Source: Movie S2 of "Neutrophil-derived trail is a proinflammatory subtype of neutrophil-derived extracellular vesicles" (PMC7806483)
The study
The authors compare two kinds of extracellular vesicles made by human neutrophils, called trails and microvesicles. They ask how each kind is made, what it carries and how it affects bacteria, monocytes, macrophages and inflamed mice.

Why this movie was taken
It belongs to the basic description of the microvesicle condition. Neutrophils purified from the blood of healthy male volunteers were loaded with a cell tracker dye (green, fills the cell) and placed in uncoated confocal dishes; the companion movie uses a fibronectin-coated chamber. Stimulants were added and living cells were filmed by fluorescence microscopy for 1 h at 37 °C, 5% CO2. The opening title card reads "Microvesicle formation (+fMLP)"; fMLP, a bacterial-type peptide, was used at 1 µM. The supplement says the movie covers various stimulators, so further title cards and clips may follow; which ones, and their order, is not known here. Single green channel. Frame interval and scale are not stated.

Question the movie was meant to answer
What happens to the shape and surface of neutrophils on an uncoated dish after a stimulant is added, and do they release any material?

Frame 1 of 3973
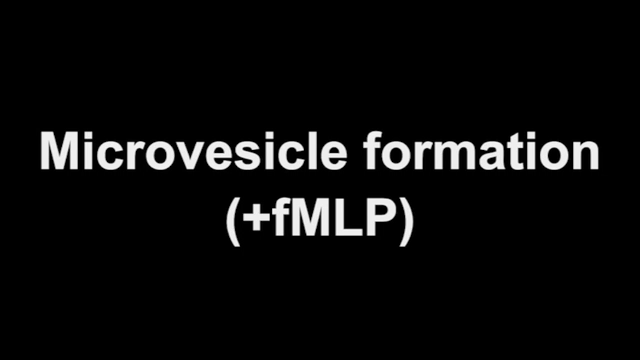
The system is a set of human blood neutrophils, short-lived phagocytes that patrol in a resting, rounded state and respond within seconds to minutes to bacterial products. They sense fMLP, a mimic of the formylated peptides bacteria release, mainly through the Gi-coupled receptor FPR1. From other work, this receptor drives calcium release, PI3K and Rac activity at a leading edge, and RhoA-driven myosin contraction at the rear, so cells polarise, ruffle and activate their β2 integrins. Because the peptide is presumably added evenly, without a gradient, cells must break symmetry on their own.

Neutrophils can shed membrane in two ways. Crawling cells that grip a substrate can leave pieces of their rear behind as trails, whereas microvesicles bud outward from the surface, a process linked to calcium, lipid scrambling and loosening of the cortex from the membrane. Omitting fibronectin should weaken traction and so favour budding, although bare dishes can still bind neutrophils. The cell tracker fills the cytoplasm, so it will report cell shape and any released material that encloses cytosol; very small vesicles may be too dim to see.

No cells are visible yet: the frame is only a title card naming fMLP, so their starting state remains unknown.

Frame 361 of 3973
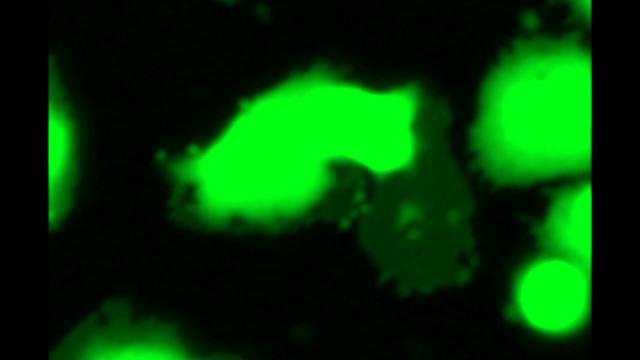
The central neutrophil passes from a quiet, spread state into a burst of surface budding without crawling, and some of its material probably breaks free. It is already well flattened on the bare dish, with a thin, smooth lamella. The margin first thickens into a brighter rim, probably as the edge folds or ruffles, then rapidly throws out knobs around much of its perimeter, some on long stalks. They contain cell tracker, so they enclose cytosol. Free, drifting fragments are almost absent before the burst, at most one at a time, but up to about six cross the surrounding medium afterwards. The longest lower stalk gives way to loose blurred bodies just as they begin to appear, which supports release, although no fragment can be followed continuously and unseen cells may contribute. Most other knobs shorten, leaving a frayed, partly withdrawn lamella and a row of small beads beside the dim neighbour.

Local cortex weakening with actomyosin contraction could drive this, perhaps triggered by fMLP-induced calcium, though no stimulus time is marked. The round cell's single bleb drops abruptly to a stub, by shedding, resorption or leaving focus. The flat, dim neighbour hardly changes; it may have leaked its dye through a damaged membrane, or simply loaded poorly.

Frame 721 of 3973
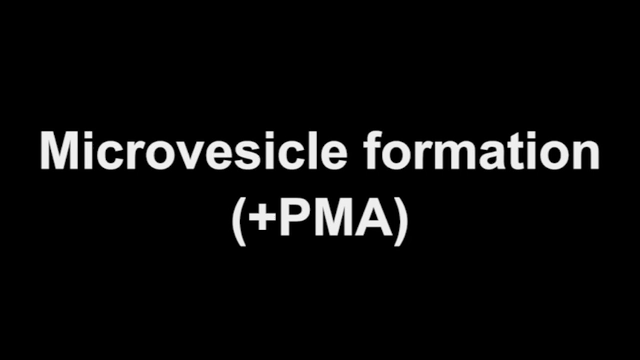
After fMLP the movie switches to other cells under TNFα, where one spread neutrophil again sheds its quiet outline in a burst. Its smooth lamella barely changes at first, then much of its perimeter sprouts thin, knob-tipped processes. These lengthen for much of the clip, one reaching the neighbouring cell, then late on many shorten, curl or reduce to beads. Faint fragments drift past at that stage, and a few beads beside one end look detached, so some tips may have been released, though a thin tether could be too dim to see. The processes grow outward from a nearly stationary edge, so they are unlikely to be retraction fibres or crawling trails. They resemble the tubulovesicular extensions described in other neutrophil studies [PMC7014225], with local loosening of membrane from cortex a probable cause.

TNFα acts through TNF receptors rather than FPR1, so the similar bursts suggest a shared late step. Neighbours hardly respond, so the trigger seems cell-specific; light stress remains possible. The larger round body enters blurred and keeps shifting, so it drifted in rather than budding from this cell.

PMA, named next, activates protein kinase C directly, bypassing surface receptors; its effect is not yet shown.

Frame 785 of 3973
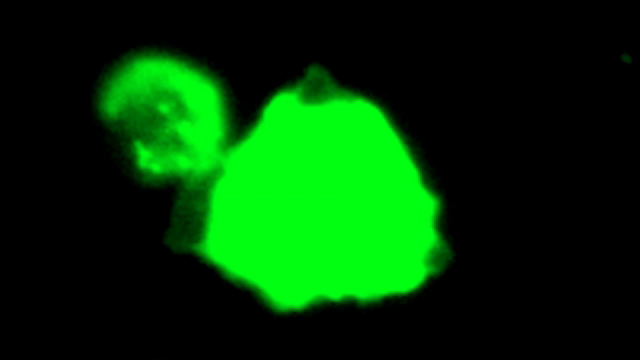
The PMA clip opens on neutrophils that are already attached to the bare dish, but not yet in a budding burst. The larger cell is broad and angular, and it extends a few thin, dim sheets from its edge. These are probably flat lamellipodia, which hold little cytoplasm and so little cell tracker. In other work, PMA-activated protein kinase C switches on β2 integrins and actin remodelling, making neutrophils adhere and spread. Whether PMA caused this shape is unclear, because no pre-stimulus view or time of addition is shown.

No stalked knobs or beads surround the cells, and one faint distant speck cannot be traced to either. Saturated signal hides the larger cell's interior and could conceal overlapping cells. The rounder neighbour touches it and carries its dye unevenly, with dark areas that may be nuclear lobes or vacuoles and bright spots where dye may have collected in organelles. The dim sheet between them could belong to either cell.

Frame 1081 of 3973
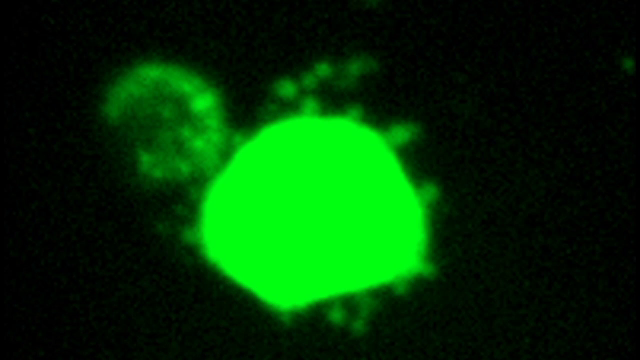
Under PMA, the larger neutrophil repeats the sequence seen with fMLP: a quiet outline, a swelling rim, then stalked, tracker-filled knobs. Just before the burst, cytosol fills the margin as bright loops that border the thin sheets and arch out from other parts of the edge. The loops break into knobs almost at once, as a tube under tension pearls into beads, so the knobs seem to form from a swollen rim rather than each pushing out alone. Budding is fast, but the aftermath is slow. One beaded process stretches away from the lower margin, and a bright body stands clear there before going from view, a good candidate for release. The remaining knobs shrink and fade, the sheets give way to beads, and the cell body draws in and becomes smoother.

A string of beads stays in place as the cell edge recedes, but its far end sways, so it is probably tethered at one end rather than stuck flat to the dish. Fading may reflect dye leakage, bleaching or focus drift, since the neighbour and background dim too.

Because PMA bypasses surface receptors, this strengthens the case for a shared late step, probably cortex weakening plus contraction; PKC can loosen membrane–cortex links through proteins such as MARCKS. The neighbour shows no clear budding, so cell state still matters, and light stress remains possible.

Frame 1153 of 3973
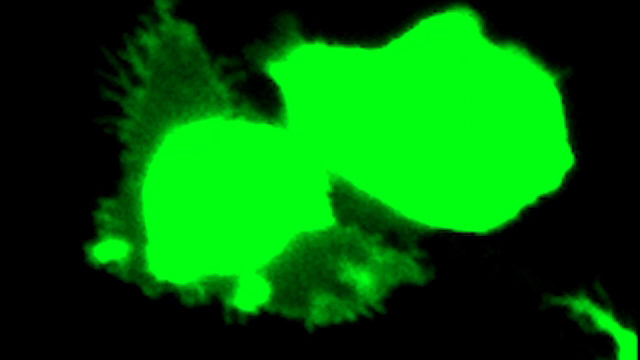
The PMA cells give way to a new set of neutrophils under TGFβ, and these are already firmly attached and widely spread. One of two touching cells is flanked by broad, thin sheets fringed with short spikes. The sheets are dim because they hold little tracker-filled cytoplasm. The spikes could be filopodia pushing out or retraction fibres left as an edge withdraws, and a single view cannot tell which. Two compact, bright knobs at the sheet margin contain cytosol, but may be blebs, thick folds or vesicles still attached. The larger neighbour has a mostly smooth outline, and a branched process enters from another cell.

TGFβ acts through serine/threonine kinase receptors. Their SMAD-driven gene response is slow, but human neutrophils also move faster within minutes of TGFβ1; tracking found random rather than directed movement [PMC13634241], so faster signalling is possible. Spreading here may simply reflect contact with the bare dish, since no pre-stimulus view is shown. No budding burst is visible yet, and saturation hides where the two bodies meet.

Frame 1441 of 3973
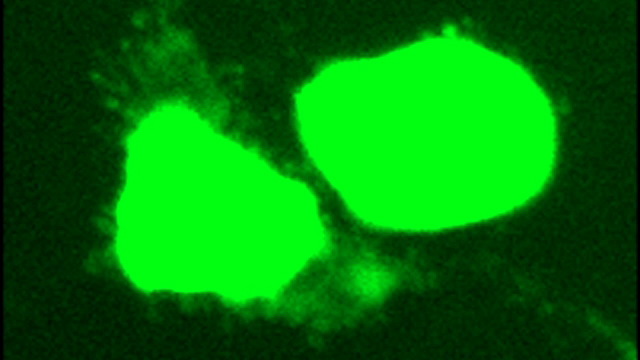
Under TGFβ, the two neutrophils loosen their contact and draw in, with only limited budding. Their bodies separate gradually, starting as a narrow cleft that still seems bridged by faint strands. The larger cell loses its angular corners and becomes a smooth oval, probably as cortical tension rises and adhesion weakens. As it does so, it raises a cluster of small buds on one side, which mostly stay attached, and extends a thin process on another; a faint bead lies off this process briefly and is then gone, so a little release is possible.

The smaller cell's sheets hold their position at first, then fray into dim beads and patches. Because the spikes do not clearly lengthen, growing filopodia seem less likely than retraction fibres or a failing lamella. The two compact knobs shrink and fade with no visible departure, so they are better explained by resorption, deflation or leakage than by release. Late on, the body bulges into the upper sheet, perhaps as cytoplasm is squeezed there by contraction.

The nearby process also fades as background rises, so dye leakage, bleaching with rescaled contrast, or focus drift may contribute. The quieter course weakens the idea that every stimulus ends in the same burst.

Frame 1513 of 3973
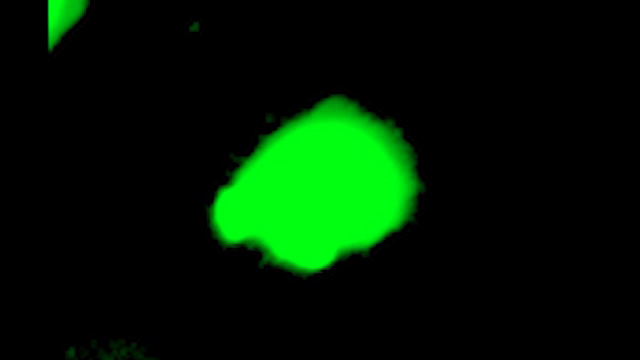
The movie leaves TGFβ for C5a, and a new neutrophil appears, compact and irregular with no budding burst in view. Two broad, rounded lobes bulge from one side, bright enough to hold thick cytoplasm. They could be blunt pseudopods pushed by actin or large blebs driven by contraction, and one view cannot tell which. Along the opposite margin lies a dimmer rim with a low peak, probably a thinner lamella, so the cell may be polarised, though its direction of travel is unknown.

C5a is a complement fragment that acts mainly through C5aR1, a Gi-coupled receptor like FPR1, so this clip offers a close comparison with fMLP. C5a's effect cannot be judged yet, without a pre-stimulus view. A few specks hug the margin and others lie farther off, but none can be traced to this cell. The nearly black background suggests dim sheets, tethers or vesicles may be clipped from view.

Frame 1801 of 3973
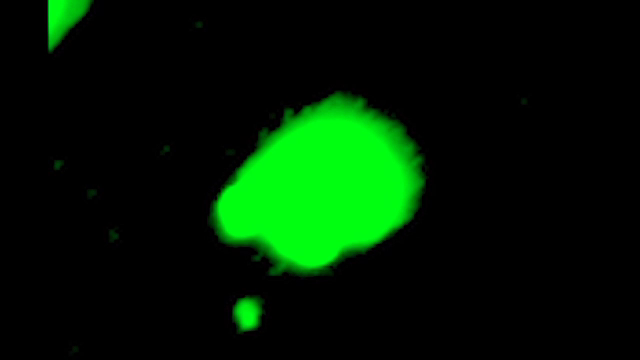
Under C5a, the neutrophil stays anchored and remodels its surface modestly, without the explosive budding seen with fMLP, TNFα or PMA. Thin, dim processes lengthen around much of its margin, one briefly curling into a loop, then shorten to a low fringe. Because the edge hardly moves, they are more likely filopodia or membrane tubes than retraction fibres. C5aR1 signalling through Gi could drive such actin remodelling, but no pre-stimulus view is available. The two lobes persist almost unchanged, which argues against advancing pseudopods or short-lived blebs and weakens my earlier suggestion of polarised migration.

A tracker-filled body appears beside the cell early, first large and blurred, then smaller and sharp, with no visible stalk. It probably sank onto the dish from the medium, as a fragment or platelet would, so it is weak evidence of release by this cell. It then stays put while slowly losing its dim flank, perhaps through leakage, bleaching or focus drift. Several faint specks also settle nearby and accumulate later, but none can be traced to this cell.

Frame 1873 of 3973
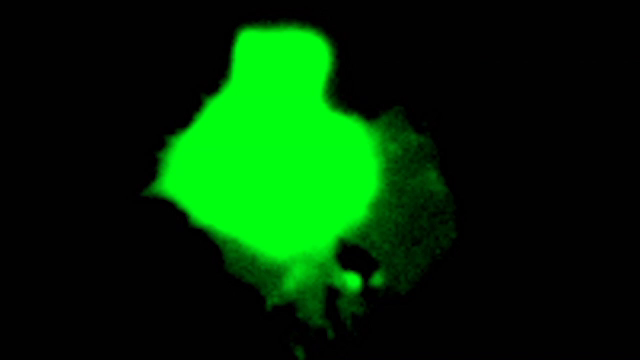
The movie moves from C5a to S100B, and this new neutrophil is already attached and asymmetric, with no stalked budding in view. Its thick body extends a broad, blunt lobe on one side, while thin, dim sheets, probably lamellae, spread from the opposite side and flank. The lobe could be a pseudopod, a large bleb or a second cell pressed against the first, since saturation hides any boundary.

One sheet ends in ragged streaks, suggesting partial withdrawal. Beside it, a dark gap is bordered by two tracker-filled knobs; the gap may be where the lamella has torn or retracted, and the knobs could be blebs, folds or vesicles still attached. A faint speck beyond the fringe has no traceable origin.

S100B is a calcium-binding alarmin released by stressed or damaged cells. In other work it signals through RAGE, which can drive Rac and Cdc42 as well as slower NF-κB responses. Without a pre-stimulus view, this shape cannot be attributed to S100B.

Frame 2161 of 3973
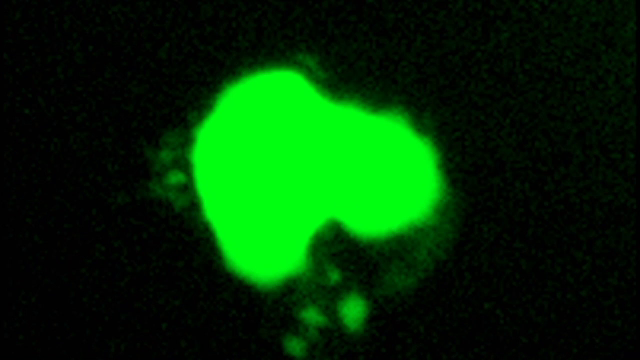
After a long quiet phase, the S100B neutrophil abruptly sprouts, contracts and redistributes its cytoplasm. One flank first throws out thin, dim processes, some with thickened tips, while its edge has not yet moved back, so they begin as outgrowths rather than retraction fibres. A few faint pieces then lie beyond the tips and are gone soon after, which suggests a little release, though tethers this dim could be lost in noise. The blunt lobe meanwhile rounds, its neck tightens and it disappears, leaving the body nearly circular. Contraction probably drew it back in, although a loosely attached second cell could have left unseen.

Soon two broad lobes push out, one over the lower sheet and one across the former side lamella, which shrinks. Myosin-generated pressure may force cytoplasm into weakly supported edges, but actin-driven protrusion is also possible. As the sprouting flank now recedes, its processes shorten and bead. The ragged lower sheet likewise becomes beads. A tracker-filled knob bordering the gap ends farther out and larger beside the new cleft, suggesting displacement or release. Here, cytosol-containing remnants seem to arise both from brief outgrowth and from withdrawal. Rising background could reflect dye leakage or rescaled contrast, and without an untreated cell S100B's role is unproven.

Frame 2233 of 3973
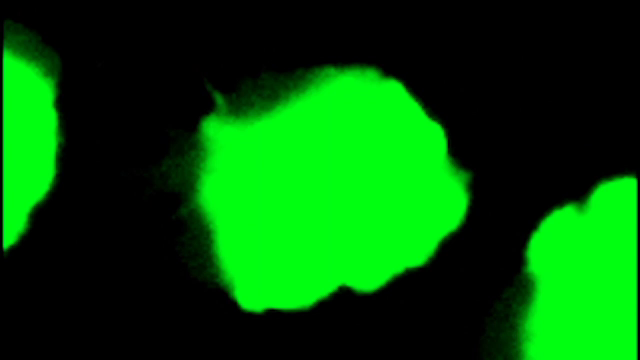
The movie moves from S100B to LPS, and the new neutrophils are already broad and probably attached, with no stalked knobs or beads around them. The central cell has a gently scalloped margin along one side, which could be low ruffles or shallow blebs. Its opposite flank fades into dim, diffuse zones, probably thin lamella, although cytoplasm sloping out of focus would look similar. A fine spike at the corner between these zones could be a filopodium or a retraction fibre. Both neighbours also carry a dim flank and are clearly separated from it, so any later budding should be easier to assign.

LPS, from Gram-negative bacterial outer membranes, acts through TLR4–MD-2, helped by CD14. In other work, it primes neutrophils through MyD88 and p38 and increases integrin adhesion, usually more slowly than Gi-coupled receptors act. Without a pre-stimulus view, this spreading may simply reflect contact with the dish, and the black background could hide faint vesicles.

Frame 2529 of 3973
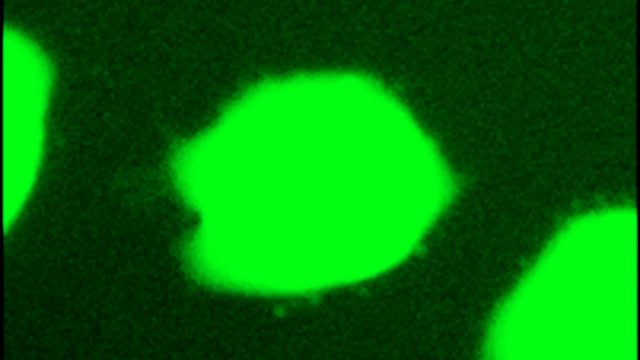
The LPS neutrophils hold their spread shape through a quiet phase, then contract into smoother outlines, and one neighbour gives the clearest sign of release in this clip. The neighbour on the right changes first: its two scalloped lobes are lost and short, tracker-filled knobs line the margin. Most shrink or merge back, which fits resorption. One larger knob at its corner instead rises off the cell, a bead of the same size then lies free in the gap, and a streaked body next appears beside the central cell before going from view. That sequence fits a cytosol-containing vesicle budding off and drifting away.

The central cell soon loses its scallops too. It raises small buds on the side facing this neighbour, and a faint bead appears off them. Small beads also appear along its lower edge, and one stays near the former margin as the body draws away, so it may be a retraction remnant or a shed bud. Both cells then bulge over their dim flanks, which had resolved into ragged-edged sheets, supporting lamella over out-of-focus cytoplasm. Myosin-generated pressure probably pushes cytoplasm there as adhesion weakens.

The left neighbour also smooths and loses its flank at about the same time, suggesting a common cue: delayed LPS signalling, or light stress. Rising background and softening edges point to dye leakage, rescaled contrast or focus drift.

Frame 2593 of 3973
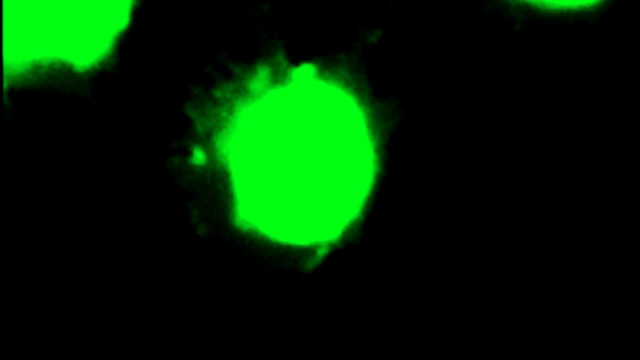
The movie moves from LPS to HMGB1, and the new neutrophil already has a compact, nearly round body ringed by a thin, uneven skirt. The skirt is patchy and frayed along one flank, resembling the withdrawn lamellae of earlier clips, so this cell may have spread and partly contracted before the view begins; a ruffling lamella could look similar. A tracker-filled knob sits on the body, probably a bleb or an attached bud. A second bright bead lies across a dim gap within the skirt, so it could be a vesicle, a retraction remnant or a thick fold still joined by thin membrane. A short process on the opposite side could be a filopodium or a retraction fibre.

HMGB1 is a chromatin protein released by dying or activated cells. In other work it signals through RAGE and TLR4, overlapping with S100B and LPS. Without a pre-stimulus view, neither the rounding nor the knobs can be attributed to HMGB1.

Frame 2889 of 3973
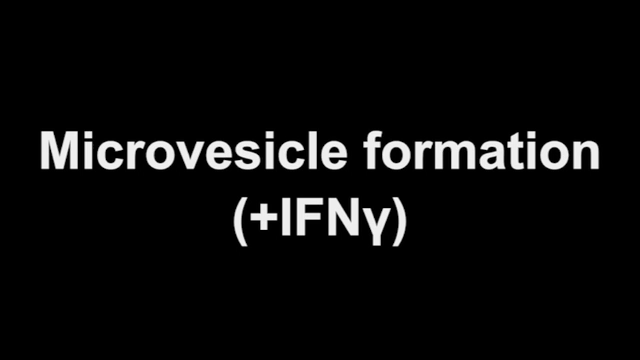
Under HMGB1, the neutrophil stays quiet for most of the clip, then contracts and bulges without a burst of stalked knobs. Its skirt soon shows as a broad sheet, partly through raised contrast, so my suggestion that it had largely withdrawn beforehand looks weaker. Later a small dark gap opens beside the body, while short processes appear along the lower margin. The body then pulls in on the gap flank, leaving the sheet as scattered beads, while a broad lobe pushes over the adjacent skirt. Myosin-generated pressure probably drives cytoplasm there as the lamella fails, much as under S100B and LPS.

The attached knob vanishes with no visible departure, so resorption is likely. The separate bead dims sharply before the lobe reaches it, so it was not simply covered; deflation, resorption or loss from the focal plane fit better. Near the end, one bead among the sheet remnants becomes larger and brighter without touching the body. It may be material gathering into a vesicle, or a fragment settling from above; tethers may persist. The neighbour hardly changes, so timing is cell-specific.

IFNγ, named next, signals through JAK1/2 and STAT1, largely by slower gene expression; its cells are not yet shown.

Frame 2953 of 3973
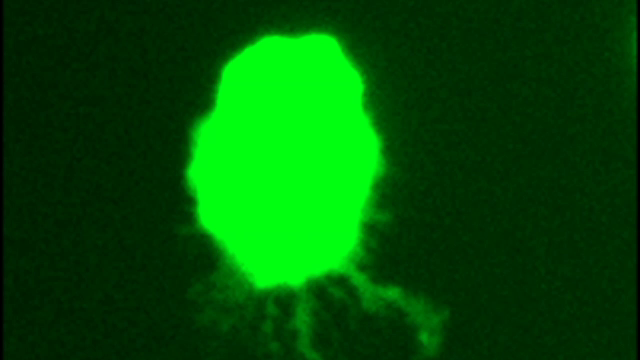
The movie moves to IFNγ, and its neutrophil is already elongated and polarised in outline: a thick body has a blunt, gently lobed end, while dim, tracker-containing strands fan from the narrower opposite end. The strands are irregular, and one is long and bent, with a slightly thicker far part. They could be retraction fibres left as the body drew away, which would resemble the trails of crawling neutrophils, or surviving folds of a collapsed lamella, since a patchy, diffuse remnant lies beside them. Outgrowing membrane tubes are also possible, and one view cannot give a direction. Two strands still appear joined to the body, so they are not released material, and no stalked knobs surround the cell.

Because IFNγ acts largely through slower gene expression, and no pre-stimulus view is shown, this shape more safely reflects earlier adhesion and partial withdrawal on the dish than a cytokine response. The raised background makes dim strands easier to see here than in darker clips.

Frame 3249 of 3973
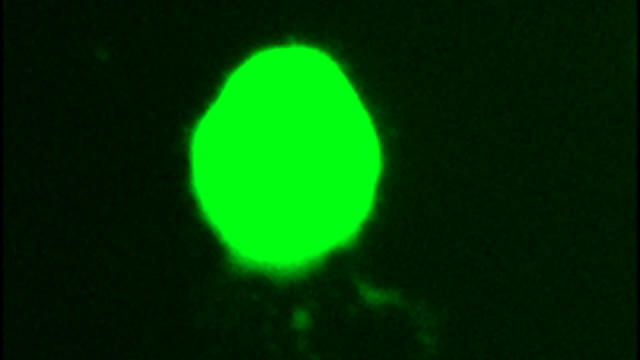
Under IFNγ, the neutrophil holds its elongated shape at first, then rounds up in place and probably leaves its strands behind, with no stalked budding burst. The blunt end briefly becomes scalloped and carries one small side knob. It then swells into a smooth dome set off by a notch, and the knob is gone with no visible departure, so resorption is likely. As the dome forms, a thin process briefly shows near its tip, and a few beaded spikes stand along the flank. One bead remains just off that margin as the edge draws in, so it may be a tethered bud or a small remnant. The notch smooths out more slowly as the body shortens into an oval, which fits rising cortical tension with weakening adhesion.

The strands keep their positions without lengthening, arguing against outgrowing tubes and against active crawling during this clip. As the narrow end withdraws slightly, a dark gap separates the bent strand from the body and the central strand is reduced to a bead. Tension-driven pearling of a dish-bound retraction fibre could do this. The background also darkens, however, so dim tethers may be hidden. A distant speck appears midway, of untraceable origin.

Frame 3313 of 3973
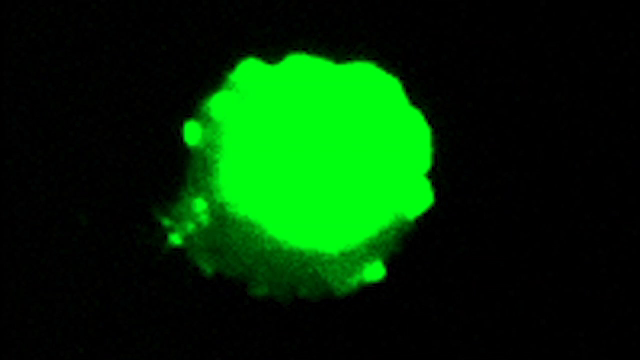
The movie moves from IFNγ to IL-4, and this neutrophil is already spread and asymmetric, with its surface partly bulged. Its thick body has a scalloped margin of broad, shallow lobes along one side, which could be blebs pushed out by cortical contraction or actin-driven ruffles. A thin sheet, dim because it holds little tracker-filled cytoplasm, skirts the opposite side and is probably lamella. Two bright knobs sit at the sheet's margin, and small beads cluster at one frayed corner. The knobs enclose cytosol but still touch the sheet, so they may be folds, attached buds or vesicles. The beads resemble the remnants left by withdrawing lamellae in earlier clips, suggesting that this corner has begun to retract.

In other work, IL-4 signals through IL-4Rα, JAKs and STAT6, mostly by gene expression, and can restrain neutrophil migration. Without a pre-stimulus view, this shape cannot be attributed to IL-4, and the black background could hide faint tethers.

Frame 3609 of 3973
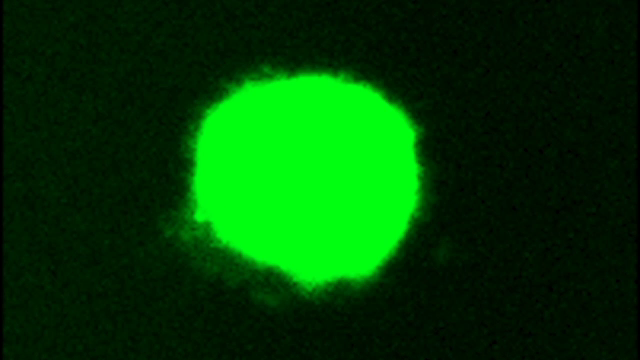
Under IL-4, the neutrophil follows the contract-and-bulge course seen with LPS and HMGB1, without a burst of long, stalked knobs. Its scallops stay fixed through a quiet phase, which makes active ruffling or cycling blebs less likely than I suggested, although the frame interval is unknown. The margin then breaks abruptly into short, tracker-filled bumps, which shrink to a fine fringe as the body becomes smoother and rounder, so most are probably resorbed.

The knob on the lower sheet gives way to dim beads before the body reaches it, so it was not simply covered; deflation, resorption or shedding could explain this. The other knob shrinks and vanishes with no visible departure. Cytoplasm then bulges over the sheet, first on one side and then across most of it, leaving a faint, frayed remnant. Myosin-generated pressure on a weakening lamella is a probable cause.

Specks appear, but none can be traced to this cell. Background rises before the contraction, so dye leaking during it cannot be the cause; rescaled contrast is likelier.

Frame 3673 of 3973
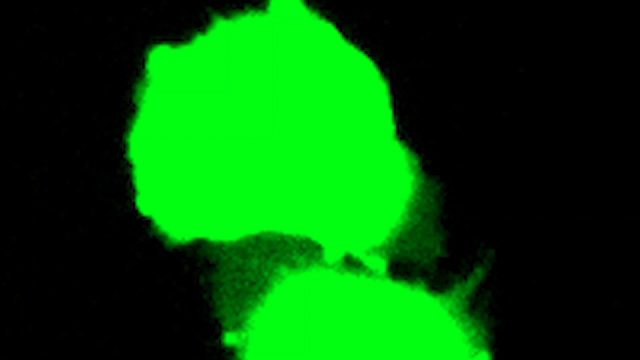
The movie moves from IL-4 to L-NAME, and two new neutrophils are already broad, close together and probably attached. Thin sheets, probably lamellae, fill part of the space between them and flank the upper cell; they could belong to either cell. Small tracker-filled knobs span the narrow gap and may be blebs, folds or contact points, so their parent cell is uncertain. Another bright knob sits at the lower cell's sheet margin, and a fine spike on its far side could be a filopodium or a retraction fibre. The upper cell's blunt corners and bumps show no stalked burst.

L-NAME differs from the earlier stimuli: it inhibits nitric oxide synthases rather than engaging a receptor. In other work, nitric oxide restrains leukocyte adhesion, so blocking it could favour attachment, but without a pre-stimulus view this spreading may simply reflect contact with the dish. The black background could hide faint tethers or vesicles.

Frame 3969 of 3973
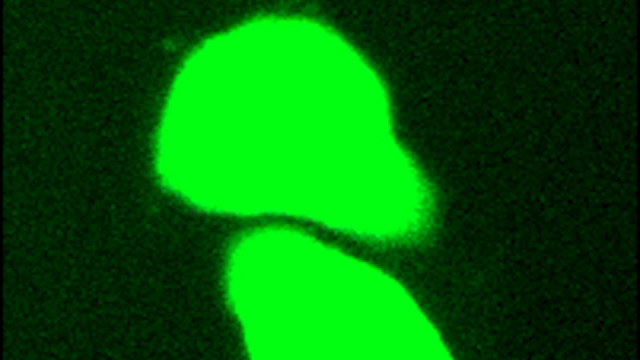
Under L-NAME, the upper neutrophil erupts after a quiet phase into short, tracker-filled knobs around much of its margin, then contracts and smooths. Most knobs shrink back, so resorption fits better than wholesale release. One at the upper corner holds its place as a faint speck while the cell edge recedes, making it a fair candidate for a shed vesicle, though a dim tether could persist. A second bead stands clear of the opposite lower corner for a short time and then goes from view, a briefer hint of release.

The upper cell bulges over its flank sheet first. The lower cell later swells into the sheet between them, suggesting that part of it was its own lamella. The knobs in the gap become discrete beads and vanish: the advancing lobe may have covered some, but one beside the lower cell simply disappears. A narrow cleft remains, so the cells have not visibly merged.

L-NAME engages no receptor, yet the course resembles LPS and IL-4. That fits a shared cortical contraction step, but equally light or dish stress, since no untreated cells are shown. Rising background and softened edges limit detection of small vesicles.

